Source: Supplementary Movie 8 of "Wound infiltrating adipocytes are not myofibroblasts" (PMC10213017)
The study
The authors follow genetically labelled fibroblasts and adipocytes after skin injury in mice, in cultured skin explants and in live wounds, and compare their movement, gene expression and matrix production. Explants are 2 mm full-thickness punches of newborn back skin, kept in culture as a model of wounding and scarring.

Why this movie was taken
It is one of a set comparing the movement of the two cell types early and late in culture. This one shows a day 1 explant from En1Cre;R26LSL-H2B-mCherry mice: nuclei of En1-lineage cells (mostly dermal fibroblasts, a few adipocytes) carry mCherry (red). Pale dots appear to be the nuclei detected by the tracking software; lines are their recent tracks, coloured by time from blue/purple (start) to red (end). Single panel, 3D live multiphoton imaging, one frame every 15 min. The printed clock runs 0 to 15 h, within the stated 24 to 48 h of culture. Scale bar 100 µm. No tissue regions are labelled.

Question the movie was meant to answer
Do the labelled cells move in the explant on day 1, and if so how far, in which directions, and how does each cell's movement compare with that of its neighbours?

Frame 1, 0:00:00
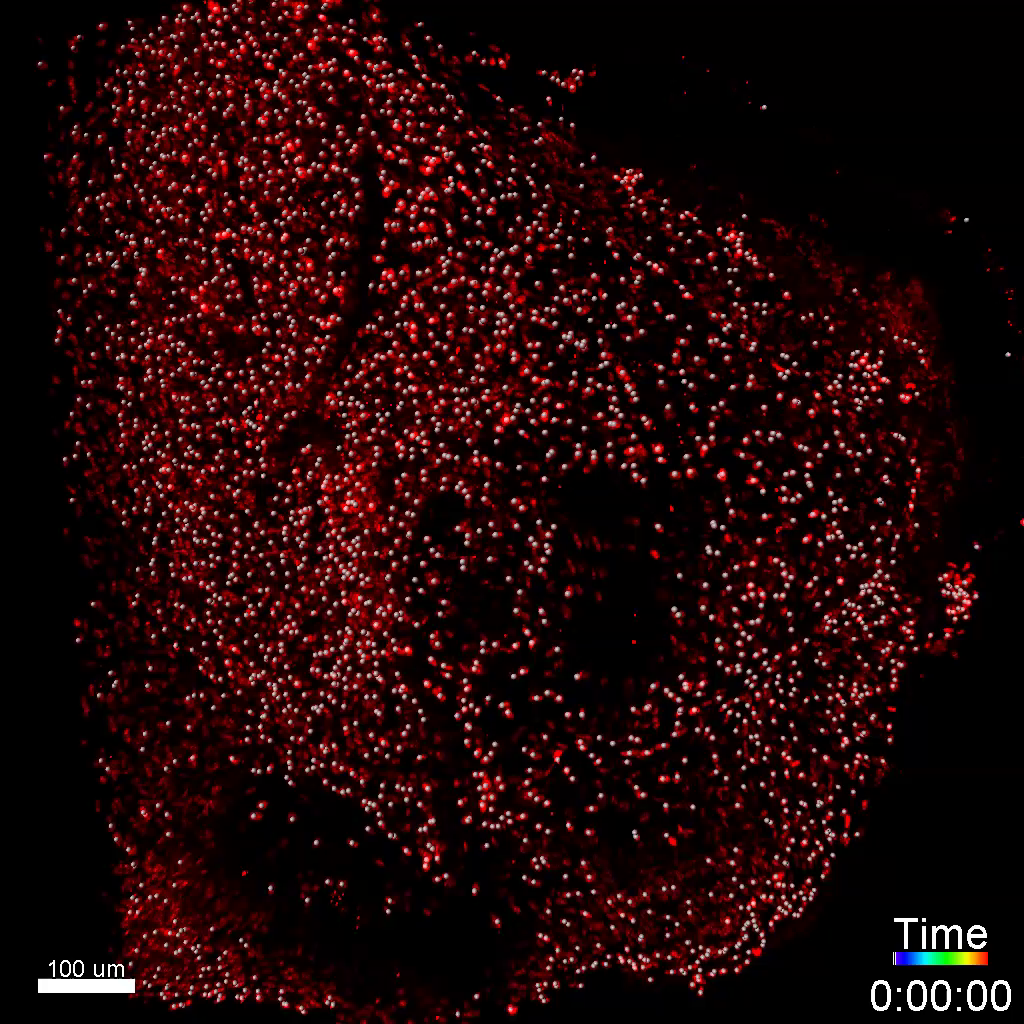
This is a living piece of newborn back skin, about a day after being punched out, so its cut edges act as a wound. Its dermal and fascial fibroblasts live in the collagen-rich matrix they build and maintain, around follicles, vessels and fat. En1-lineage fibroblasts are known from other work to lay down most of the scar in mouse back skin, and in similar explants those of the deep fascia move together toward the centre and contract the skin [PMC7648088]. H2B-mCherry sits on chromatin and marks descent, so it reports where each En1-lineage nucleus is, but not cell shape, current En1 expression or whether the cell is a fibroblast or an adipocyte.

At the start of this recording the lineage fills most of the imaged part of the explant, with well over two thousand nuclei, tightly packed across one broad side and thinner around several gaps. The tissue runs out of view at the upper end of the dense side, and that side's straight flank is probably also the limit of the imaged volume; the curved rim opposite is the clearest cut margin. A narrow, nucleus-poor cleft crosses the dense area. These spaces could hold unlabelled follicles, vessels or fat, or be folds or holes; nuclear label alone cannot say. A few tight clusters sit at the margin.

No movement can be judged yet, as no tracks have formed. Neighbours going separate ways would suggest individual crawling; shared, parallel paths would suggest coupled migration or tissue being pulled or drifting.

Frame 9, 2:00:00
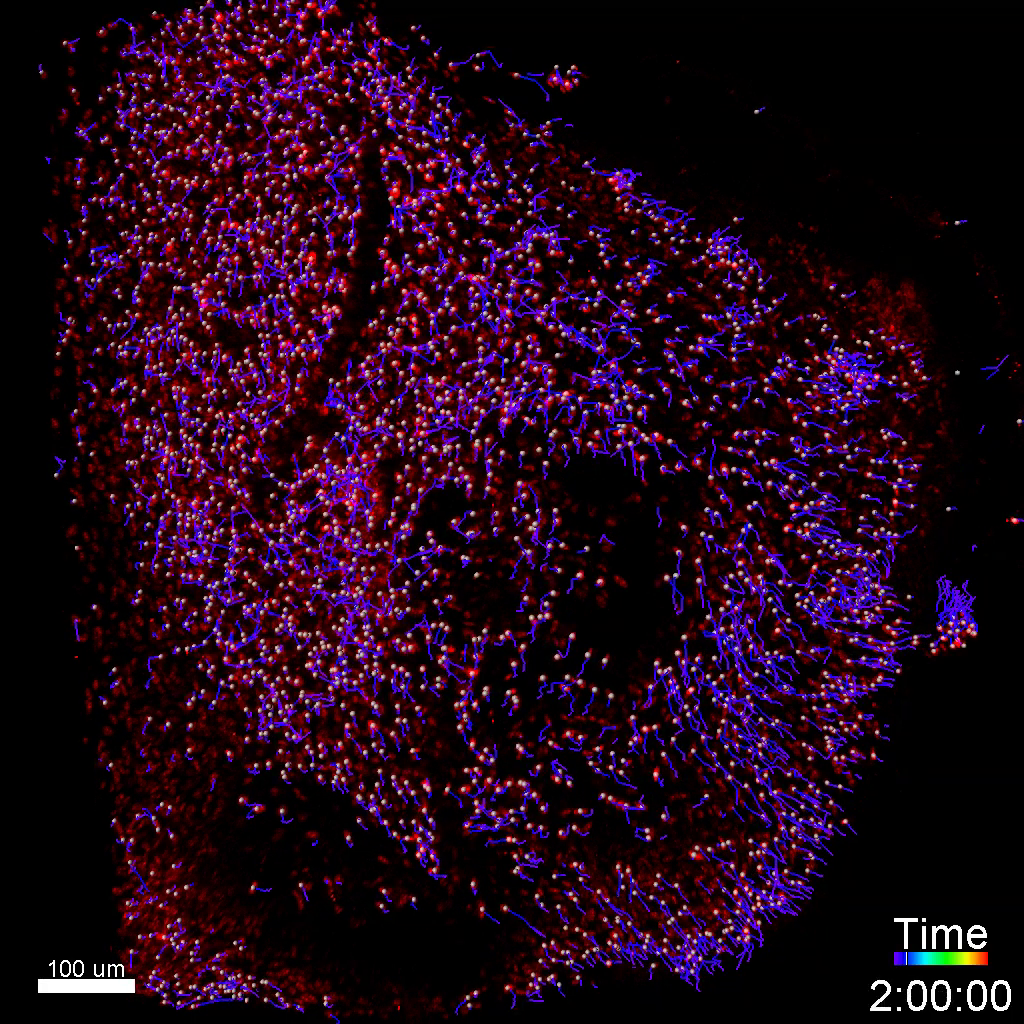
The En1-lineage cells are already moving, but in two different ways. On the thinner side of the explant, between the large gap and the cut rim, neighbouring nuclei follow long, nearly parallel paths that bend gradually across the tissue. Most rim nuclei sit at the inner ends of their tracks, so this region has shifted inward by about 20 to 25 µm in 2 h, mostly by steady lengthening. In the dense region, cells have shifted only about 6 to 9 µm and agree less well with their neighbours, though the tracker may swap tightly packed nuclei there.

Rigid drift of the whole explant cannot explain this, because the cleft stays nearly in place and the compact cluster outside the rim travels as a unit along the edge on its own course. The shared paths fit cells coupled by adhesions or by matrix. Fibroblasts probably pull on collagen and draw the free rim inward, but collective crawling or passive recoil would look similar with only nuclei labelled. The large gap has not clearly closed.

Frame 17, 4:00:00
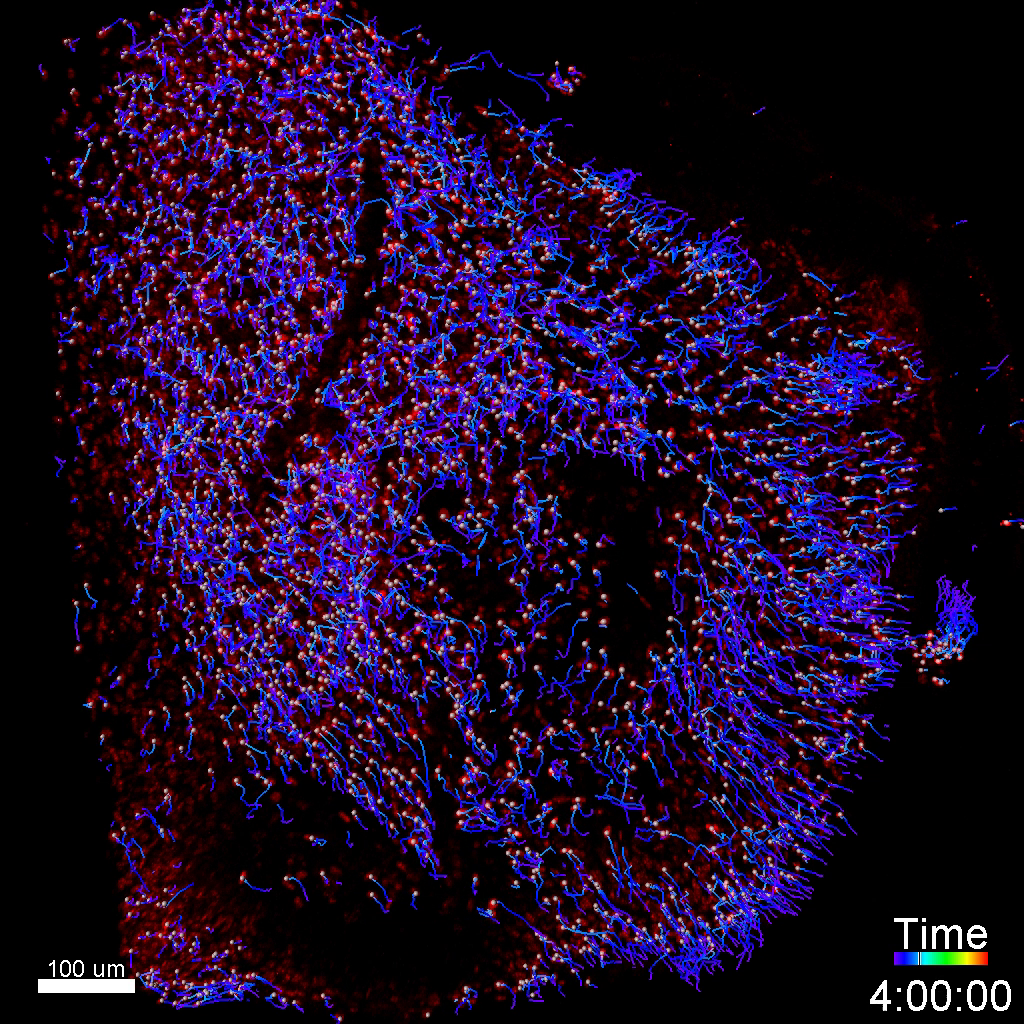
The En1-lineage cells keep moving inward, and more of the explant's free margin now takes part. Nuclei along the oblique upper edge have joined in, each lying at the inner end of its path, so rim cells converge from several sides at once. Neither drift nor rotation of the whole piece would give that pattern. Rim cells have now come in by roughly 30 to 40 µm, a few by about 50 µm, starting near 11 µm per hour and easing to about 7 to 8. This gentle slowing over hours is unlike quick elastic recoil after the cut, but crawling, matrix contraction or slow relaxation of the tissue would all fit it.

Neighbours still keep nearly parallel courses, as expected if adhesions or shared matrix link them. Cells in the lower half of the dense side have begun to share a course too, moving about 13 to 15 µm up toward the cleft since 2:00, while the upper dense side stays mixed. Cells bordering the top of the large gap move away from it, so this is not simple hole closure. A faint nuclear patch at the outer corner barely shifts, perhaps a separate layer left behind. The outlying cluster has turned toward the explant and loosened slightly, possibly drawn by cells or matrix strands connecting it to the rim.

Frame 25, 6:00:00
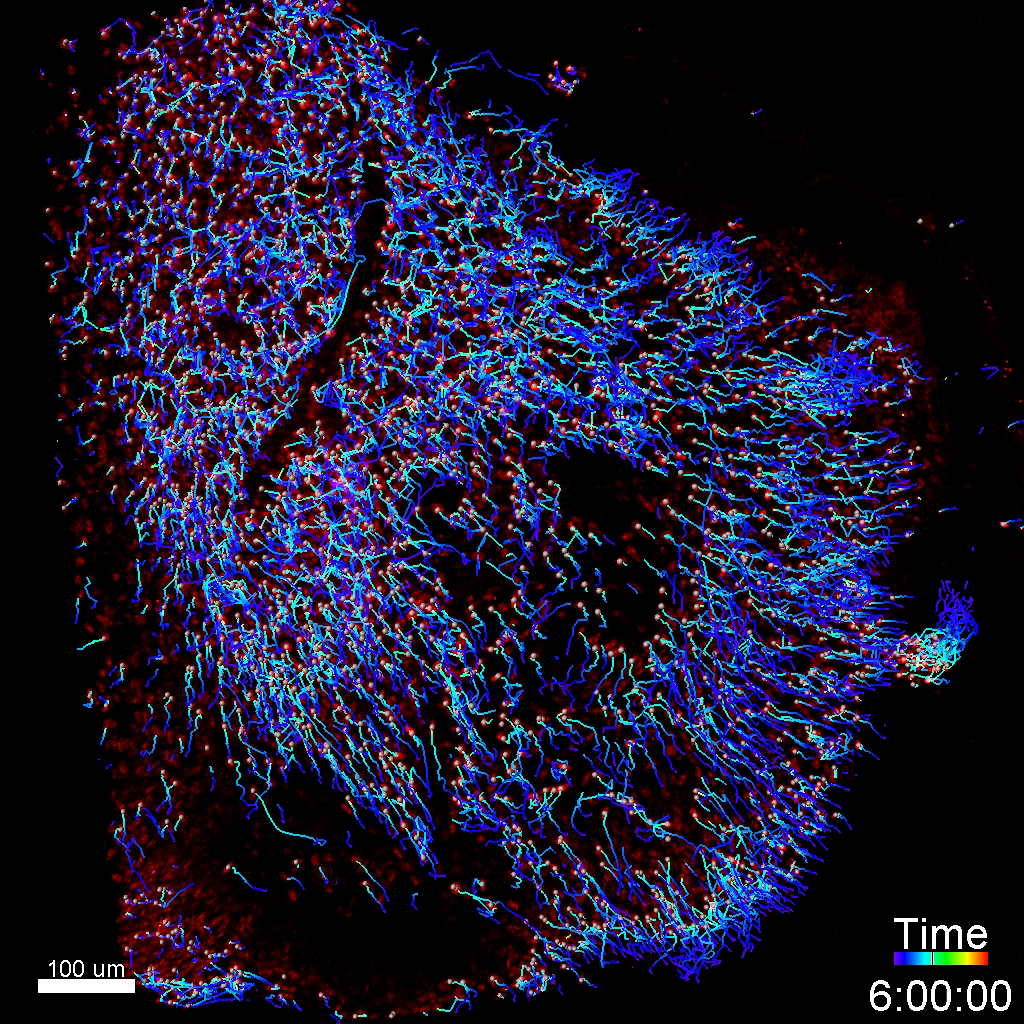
The coordinated movement of the dense side is now plain to see. En1-lineage cells in its lower half run in long, nearly parallel files up toward the lower end of the cleft, adding another 11 to 17 µm since 4:00, while rim cells keep moving inward more slowly than before. The upper dense side stays mixed.

The files have built up steadily, at roughly 4 to 8 µm per hour, with no sudden turn. Gradual travel shared by so many neighbours fits slow tension passed through shared matrix or adhesions, or collective crawling, better than a slip of the tissue. The cleft holds its place, which argues against a shift of the whole sample.

The outlying cluster has turned inward and nearly meets the rim, still travelling as a group. Some cells now lie in the lower part of the large gap, but its upper part remains empty. Nuclear tracks still cannot separate active crawling from being carried by contracting matrix.

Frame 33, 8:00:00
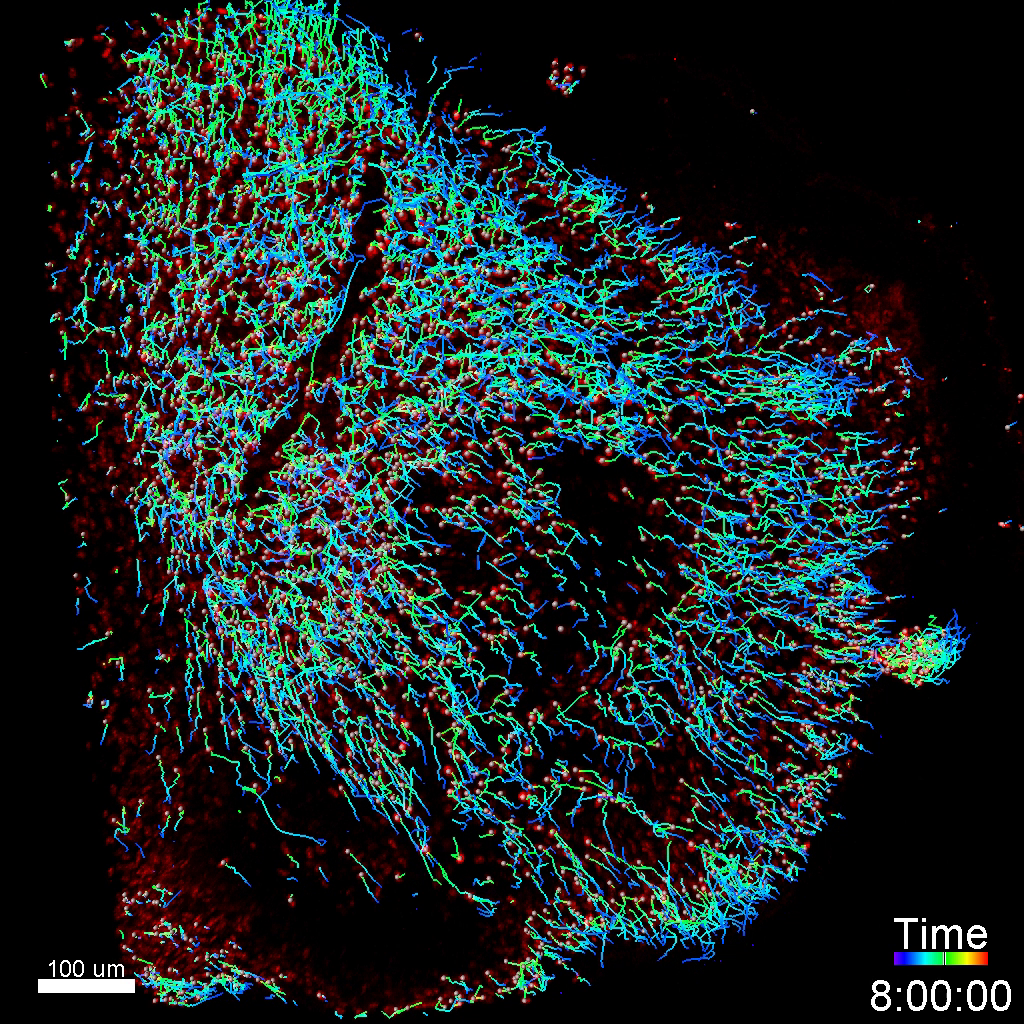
The coordinated movement has now reached the upper dense side, the region that was still mixed at 6 h. En1-lineage cells at its top begin to drift inward from the upper end at about 7:00, a few micrometres per hour, then shift together by about 7 to 11 µm between 7:45 and 8:00, leaving near-parallel paths lengthwise through the tissue. So many neighbours moving in one 15 min step suggests that the tissue itself gave way or was pulled, more than each cell speeding up alone. Deeper in the same region, paths still cross.

The side rim is quieting. Its cells have slowed gradually from about 11 µm per hour at the start to about 4, and their newest path segments are shorter and more kinked. The matrix there may be becoming taut or compacted enough to resist further pull, which is a guess.

The outlying cluster now abuts the rim and has advanced only about 10 µm, its internal paths tangled. The upper large gap remains sparsely populated, so inward movement has not closed it.

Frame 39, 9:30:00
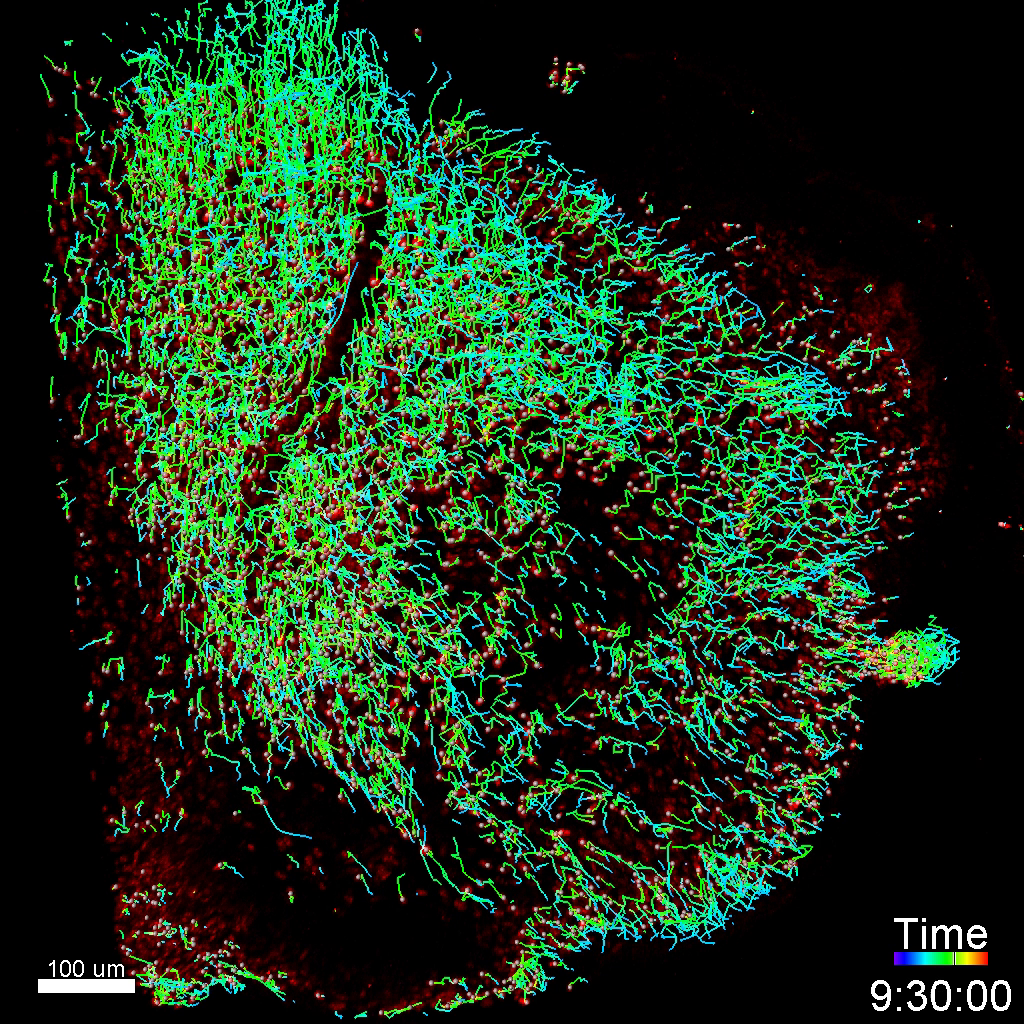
The dense side has just shifted as one sheet, and shortened along its length as it went. Between 8:00 and 8:30, En1-lineage cells from its upper end down through its lower half all move the same way, lengthwise from the upper end: about 40 to 50 µm or more near the top, about 30 µm around the cleft, and only 10 to 15 µm or less in the lower half. Most of this happens in a single 15 min step. The lower cells are thus carried back against their earlier upward course, before resuming it slowly. The cells along the straight flank, barely tracked before, go with the sheet.

The upper cells covered nearly 30 µm in 15 min, about ten times the early speed of the rim, which is too fast and too simultaneous for crawling. The opposite rim and the small cluster beyond the upper edge stay put, so the sample did not simply drift. Stored tension probably released as this part slipped, bent or came loose from what lay beneath it; related explants are known to shrivel and relax periodically and to bend [PMC7648088]. An outside disturbance cannot be excluded.

The cleft's upper end has moved with the sheet by roughly 25 to 30 µm, and its lower end has become narrower and partly filled by nuclei. The opposite rim keeps its slow pace with short, kinked paths, so movement is strongly regional. The outlying cluster creeps inward only about 10 to 15 µm, and the large gap remains sparsely populated.

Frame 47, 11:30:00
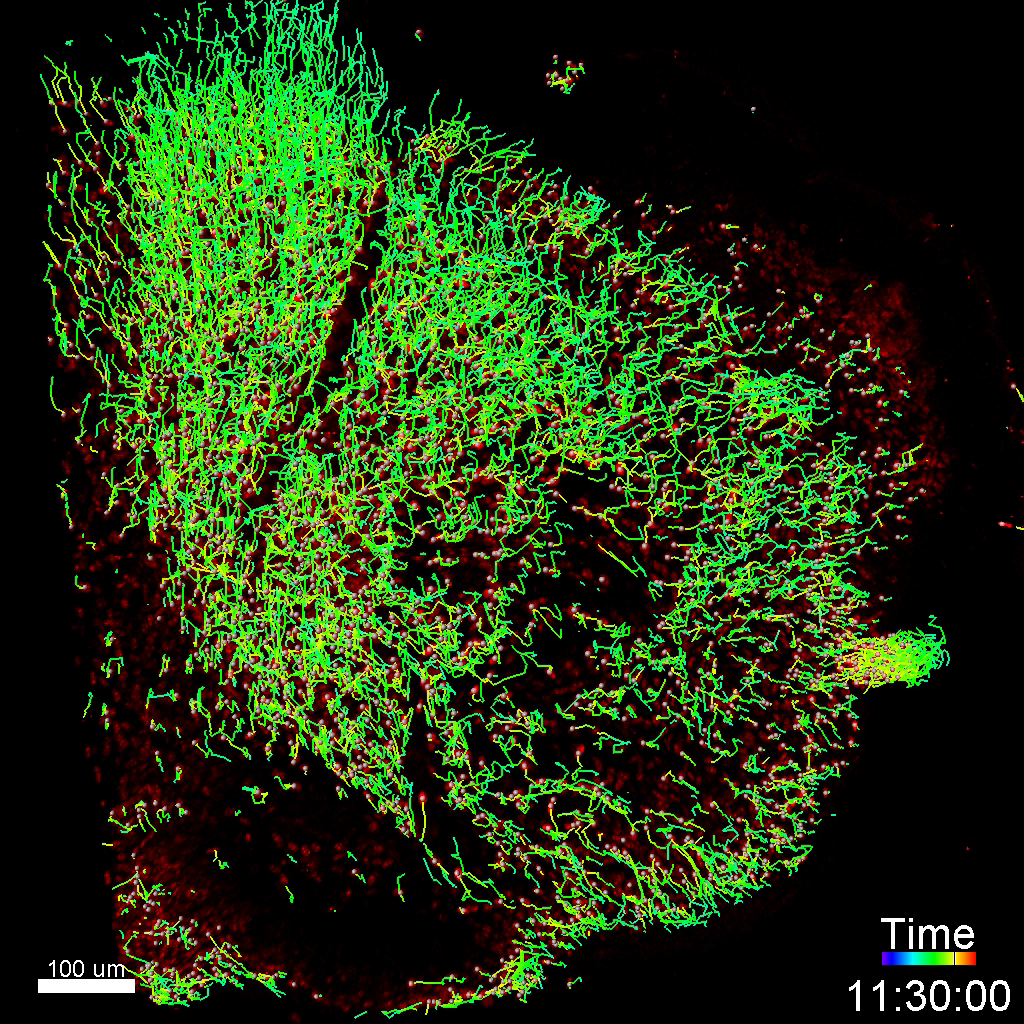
After its sudden shift the dense side moves slowly and unevenly. En1-lineage cells at its upper end keep coming inward together at about 8 to 10 µm per hour, although their long paths mostly record the earlier shift. Around the cleft they move only about 3 to 4 µm per hour, and in the lower half they have returned to a slight upward drift of 1 to 4 µm per hour on short, tangled paths. Cells along the straight flank take long slanting courses inward and along the tissue, with a small extra step at 10:45 to 11:00, at about 10 µm per hour. Nuclei keep entering view behind them, so this is tissue sliding past the limit of the imaged volume, probably pulled by compacting matrix, and not a free edge retracting.

The cleft shifts little and its lower end stays narrow. The outlying cluster speeds up, advancing roughly 20 µm and overlapping the rim, still as a group; adhesion or matrix linkage could explain this, but nuclei alone cannot show fusion. A few cells beside the large gap follow separate, straighter paths, possibly individual crawling. The gap has broken up into smaller empty spaces as nuclei come to lie across it, but it has not closed.

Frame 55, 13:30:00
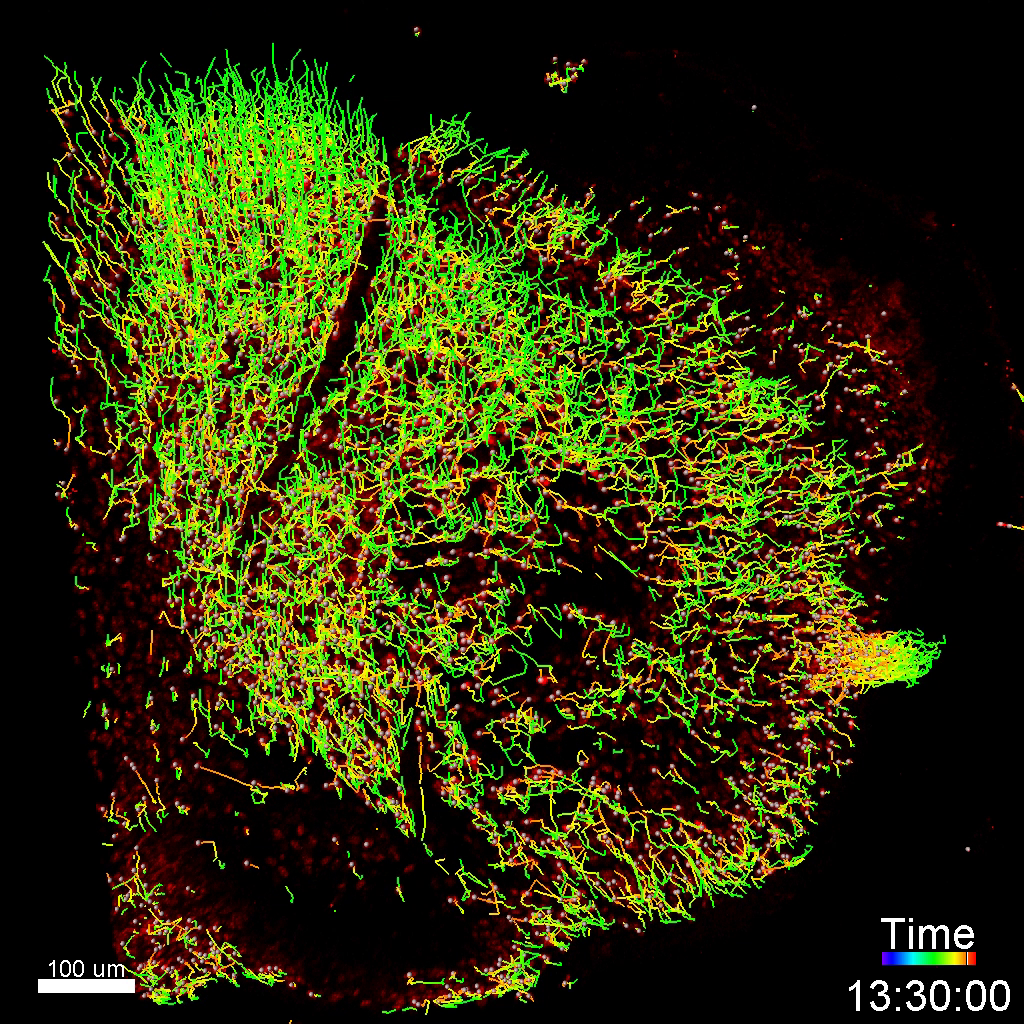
The explant goes on contracting slowly, with no further sudden shift. En1-lineage cells at the upper end of the dense side still come inward at about 5 to 7 µm per hour, but those around the cleft move only 2 to 3; as the oldest path segments expire, the files shorten, so this is reduced movement, not retreat. The cells of the straight flank keep their slanting inward courses. Along the lower rim, neighbours show longer, straighter, near-parallel paths with tails at the free edge; at about 6 µm per hour they are back near their pace before the 8:00 shift, perhaps as tension redistributes through matrix. The side rim likewise keeps 5 to 6 µm per hour.

The outlying cluster advances roughly 25 to 30 µm and its leading cells now lie within the rim, fanning slightly but still travelling together. Crawling in or being towed by matrix would look alike.

The cleft's lower part is clear again, so the nuclei that lay across it were passing or briefly overlying. Only small remnants of the large gap are left empty.

